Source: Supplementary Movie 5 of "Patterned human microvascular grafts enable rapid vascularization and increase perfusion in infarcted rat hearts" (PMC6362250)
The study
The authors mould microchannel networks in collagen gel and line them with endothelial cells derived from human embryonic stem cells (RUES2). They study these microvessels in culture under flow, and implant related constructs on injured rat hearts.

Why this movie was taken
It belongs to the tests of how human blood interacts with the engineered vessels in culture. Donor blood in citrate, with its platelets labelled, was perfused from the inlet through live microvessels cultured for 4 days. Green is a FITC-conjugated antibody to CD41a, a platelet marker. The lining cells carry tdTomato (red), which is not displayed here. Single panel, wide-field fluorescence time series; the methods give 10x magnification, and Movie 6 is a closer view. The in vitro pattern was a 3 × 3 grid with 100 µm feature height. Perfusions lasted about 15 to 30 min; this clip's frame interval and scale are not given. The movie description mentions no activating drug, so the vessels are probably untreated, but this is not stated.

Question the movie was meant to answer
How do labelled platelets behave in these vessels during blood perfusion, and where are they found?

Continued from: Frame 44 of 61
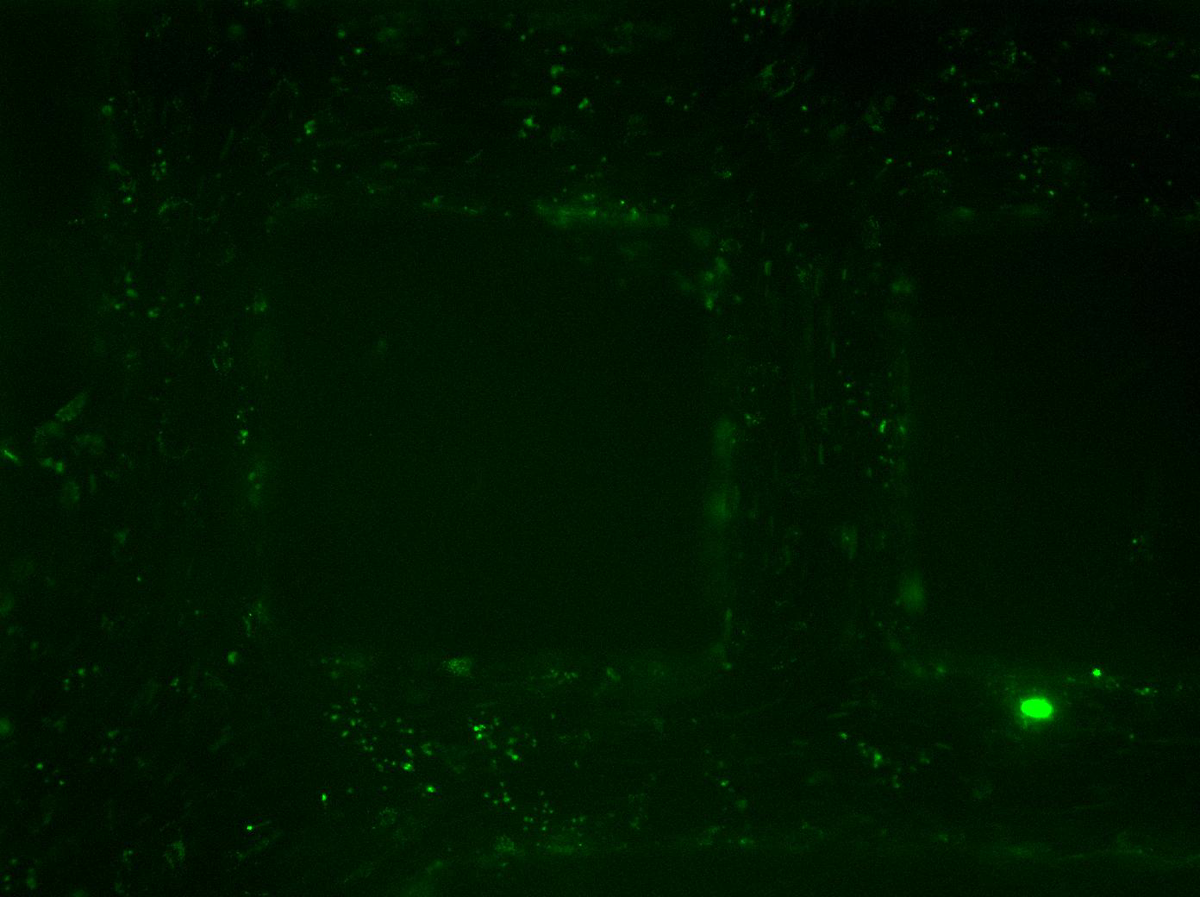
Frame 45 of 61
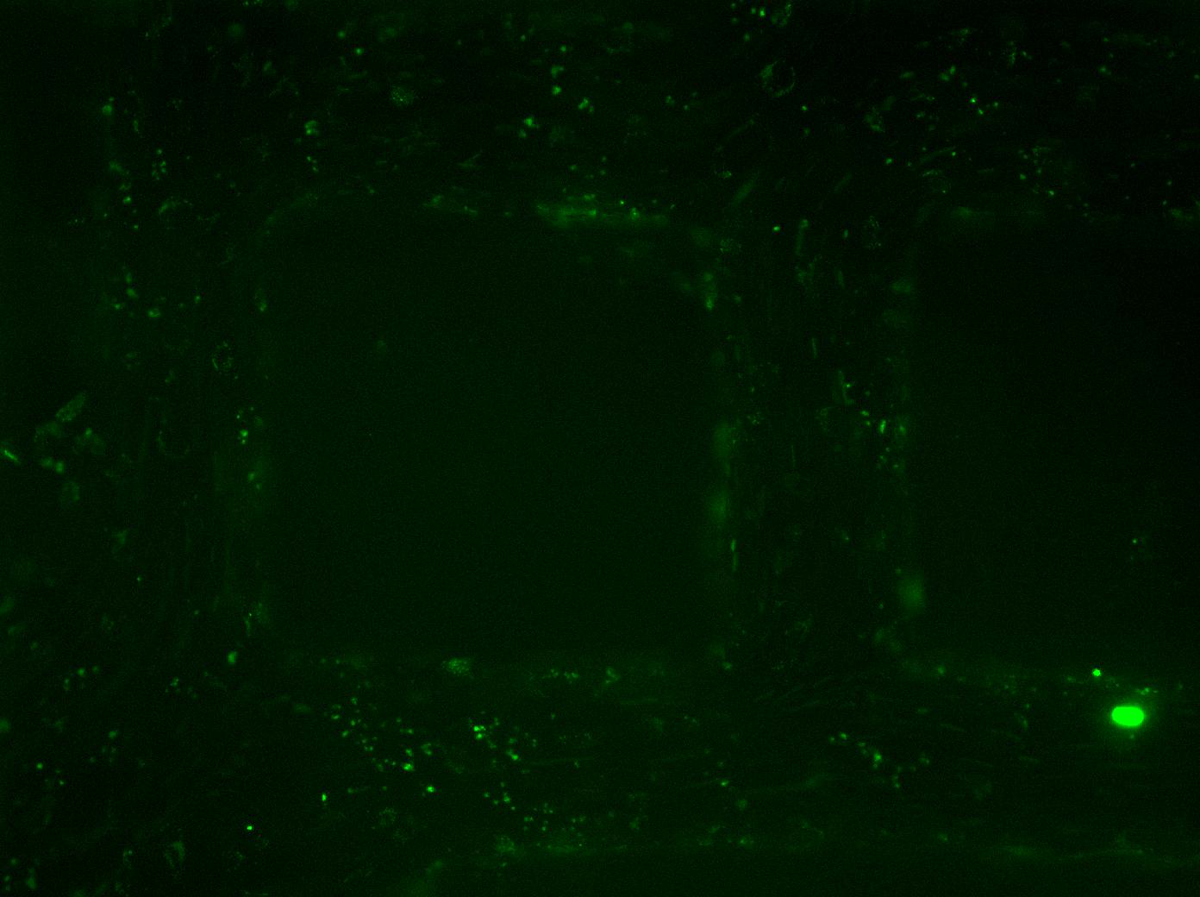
The stream beneath the right-hand post is still carrying the bright body downstream. It advances roughly three times its own image length in one frame, almost parallel to the post edge. It keeps nearly the same flattened outline, so its motion is probably fairly steady, although saturation hides small changes in speed. Faint dashes from platelets behind it lie along the channel with a similar slight tilt away from the post. That suggests they share its local flow, with the stream spreading across the channel after the division.

The body passes just below the bright point and small group on the post's lower edge, which neither capture it nor visibly come loose. Either it does not touch them, or any contact is too brief for bonds to hold.

Oblique streaks at the junction and lengthwise ones in the branch show that blood still feeds both outlets. The bound groups on the channel floor and beside the right-hand post's left wall show no clear growth or loss.

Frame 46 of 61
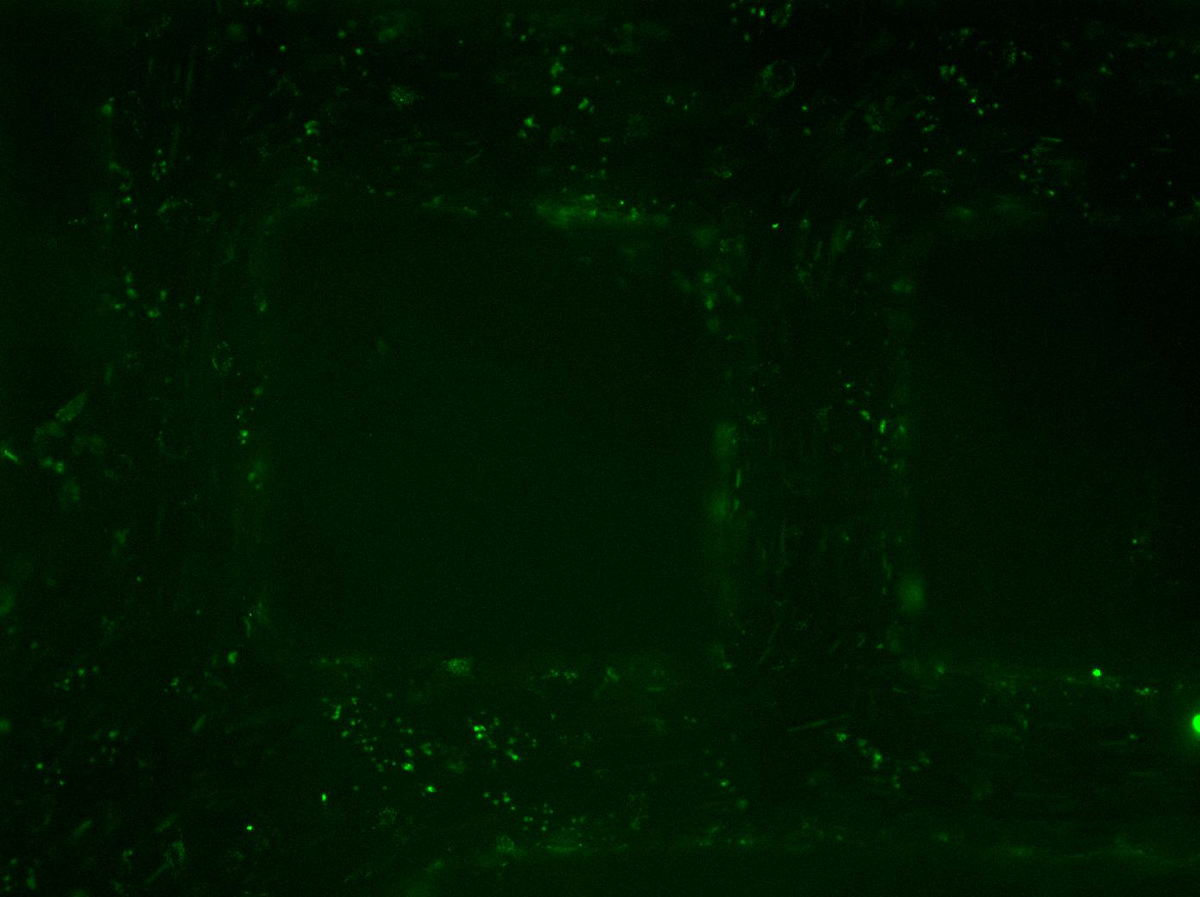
The stream beneath the right-hand post has carried the bright body to the edge of view, where it is cut off, so its length and speed can no longer be judged. It crossed every part of the lower channel in view without arresting, so this lumen is open along that path. Its identity is still unresolved, so its passage says little about how platelets themselves adhere.

It leaves no visible trail. The bright point and small group on the post's lower edge keep their places after it passes, which argues against both detachment and transfer of material to them.

Ordinary platelet traffic continues through both outlets. A long streak crosses the junction just above the bound floor group, and oblique dashes feed the branch. Along the central post's right wall, a short dash now lies farther toward the upper junction than a similar one before; if it is the same platelet, it supports the upward flow described earlier. The bound groups show no clear growth or loss.

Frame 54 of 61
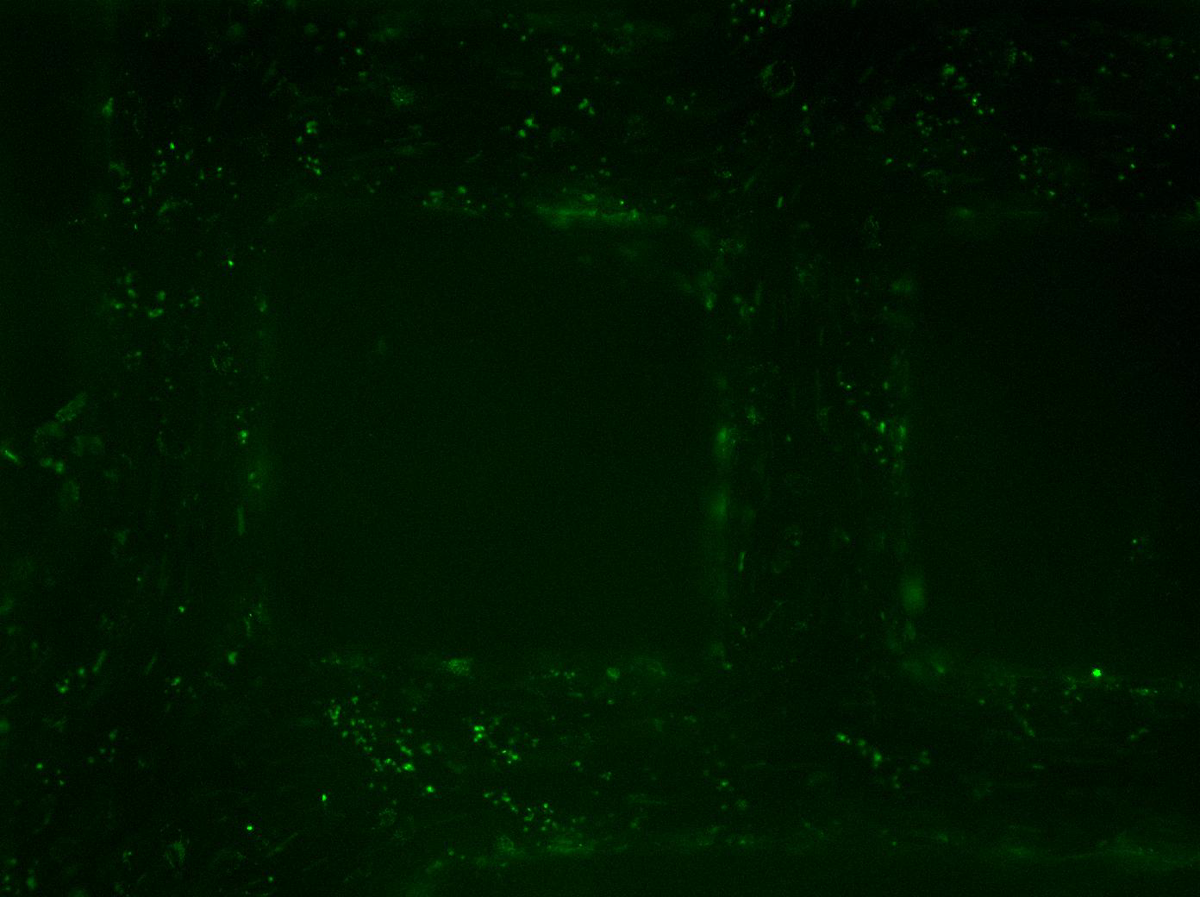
Platelet capture continues at a steady pace and stays patchy, with the existing sites filling in more than new ones opening. The floor beneath the central post still gains most: over a dozen new lasting points, and clearly more lit area. In the junction above and left of the central post, a loose scatter has also become denser. More discrete points sit in the upper channel, above both posts. Some may be slow near-wall passers-by, but the repeated gains at the same places suggest locally adhesive lining, perhaps with exposed von Willebrand factor or collagen.

Almost all the platelets bound at the start of the interval are still there, and the group near the right-hand post's lower left corner keeps its arrangement, so they are firmly held. On the floor, though, neighbouring points now touch and form compact clumps and short rows many times the area of a single dot. Some platelets may therefore be binding to one another, although crowding on an adhesive patch would look similar at this resolution. No large, growing mass appears, and citrate may be one reason. The bright point on the right-hand post's lower edge has not grown since the start, so it may not be a platelet clump at all.

Lengthwise dashes still run in the branches, including the one left of the central post, so blood continues to flow past these deposits.

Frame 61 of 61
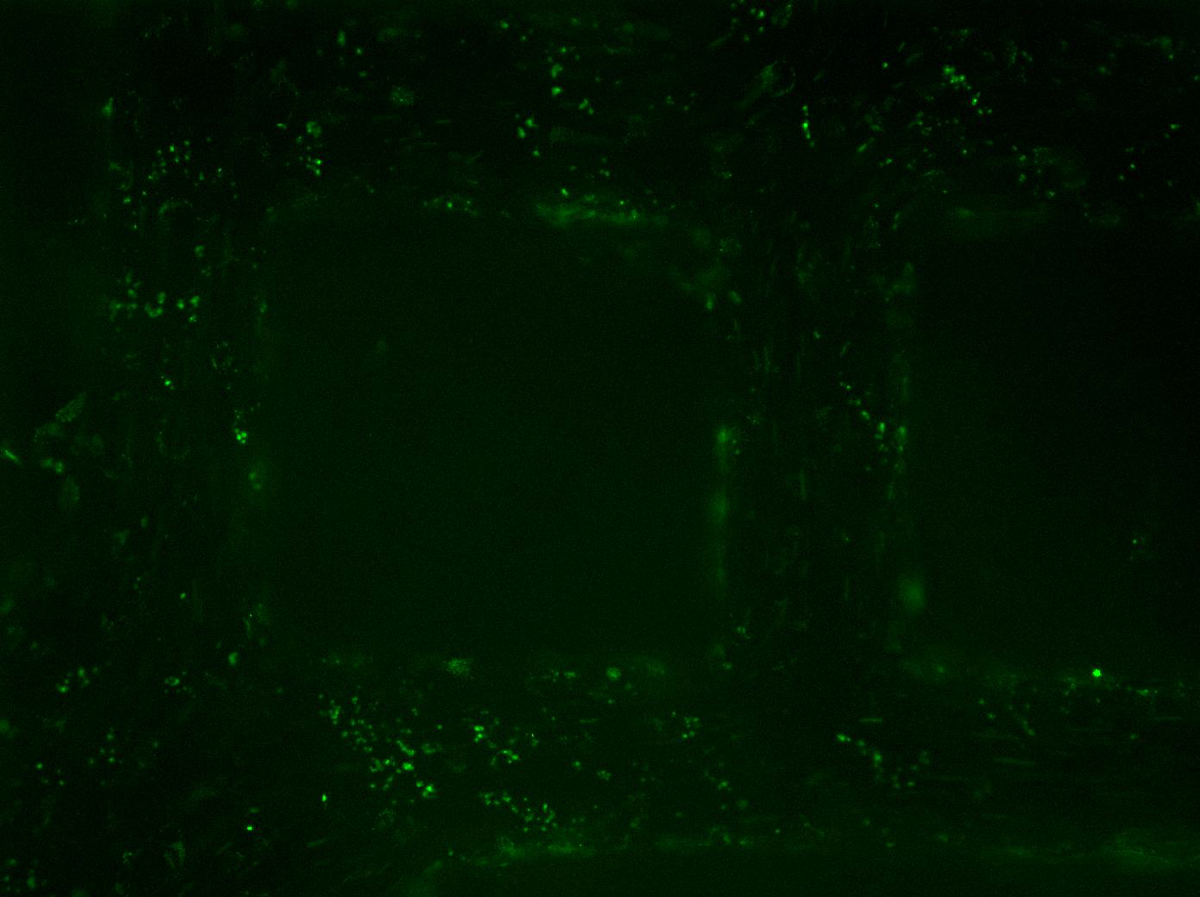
Platelets are now being captured in the junction above the branch between the posts. Three points were already bound there in a loose row. One bright body, a platelet or small clump, joins the middle of the row late in the interval and stays to the end, and the gap closes into a short chain. The chain is steep and lies at an angle to the streaks, which lean toward the right-hand post, so it does not look like a von Willebrand factor strand trailing in the flow. Bound platelets may have caught a passing one, or the surface under the row may be sticky. Three frames are too few to call it stable.

Elsewhere, platelets mainly add to existing patches: left of the central post, in a bright cluster in the upper channel above the right-hand post, and on the floor beneath the central post, where touching points form larger clumps. The blurred deposit on the central post's right wall is still about as bright as at the start of this interval. A dash climbing beside that wall in fairly even steps confirms that the branch still flows toward the upper junction.

By the end, adhesion is patchy, with many platelets still passing and no visible occlusion. The lining restrains platelets incompletely, but whether gaps, activated endothelium or collagen cause the capture cannot be told from CD41a alone.

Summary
Endothelium normally keeps passing platelets quiet; where it is activated or incomplete, von Willebrand factor or collagen can capture them. The frame interval is unknown, so times are frame numbers. At frame 1 the network held few platelet-like points, and most signal was faint and probably endothelial. In frames 2–3 the haze dimmed, first at the lower left junction and then everywhere, probably as blood filled the lumens, and streaks of CD41a-labelled platelets followed. From about frame 9, platelets attached at a nearly steady rate, roughly five lasting points per frame across the view, and hardly any let go. Flow ran along the lower channel, up the branch between the posts, and toward the right-hand post above. By frames 31–39, platelets were collecting in preferred patches, especially on the floor beneath the central post, and a few slowed before arresting. A very bright body crossed the lower channel in frames 40–46 without lodging or visibly dislodging bound platelets. By frame 61 the patches were denser and partly joined into small clumps, while platelets still streamed past.

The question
The movie answers this partly. Many platelets pass through the lumens, while a growing minority binds the wall in scattered patches. Points that hold their place over three frames rise from about 120–140 at the start, mostly endothelial patches, to about 380. About nine in ten of the new points present at frame 23 are still there at the end. The gain is on the floor beneath the central post, near the right-hand post's lower left corner, along the branch walls, and in the upper and left channels. No visible occlusion develops. The closer view of a sprout in Movie 6 starts with some bound label and shows no net gain by the same count, so accumulation is not uniform. Its different magnification and unknown start time make it a weak comparison. The movie does not show whether bound platelets are activated, whether they sit on endothelium or exposed matrix, or how much citrate restrains them. In related engineered microvessels, citrated blood still formed platelet–von Willebrand factor strings after endothelial stimulation (PMC4522708) and could coagulate after injury (PMC6918119), so citrate alone may not explain the mild response.

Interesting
First, platelets fill in particular patches, at first as separate points and later as touching clumps and short rows (frames 31–61). Local gaps, activated endothelial cells or slow flow could each favour capture. In similar microvessels, platelets adhered to collagen exposed in small gaps without forming thrombi (PMC6918119). I am confident of the patchiness, not its cause. Overlaying tdTomato with VE-cadherin, von Willebrand factor and collagen staining, plus flow mapping, would separate these.

Second, new platelets stop beside bound ones: near the right-hand post's left wall (frames 37–41), and in the upper junction, where a bright body joined a row already bound (frames 59–61). This could be platelet-to-platelet recruitment or a locally sticky surface. The upper row lies at an angle to the flow, which makes a trailing von Willebrand factor strand less likely. My confidence is low. Longer, faster imaging with von Willebrand factor labelling, ADAMTS13, or αIIbβ3 blockade would test it.

Third, the bright body (frames 40–46) could be an embolus shed upstream, an antibody aggregate or debris. I am fairly sure flow carried it, but not of its identity. A second platelet marker, an isotype control, filtered antibody and imaging of upstream vessels would help.

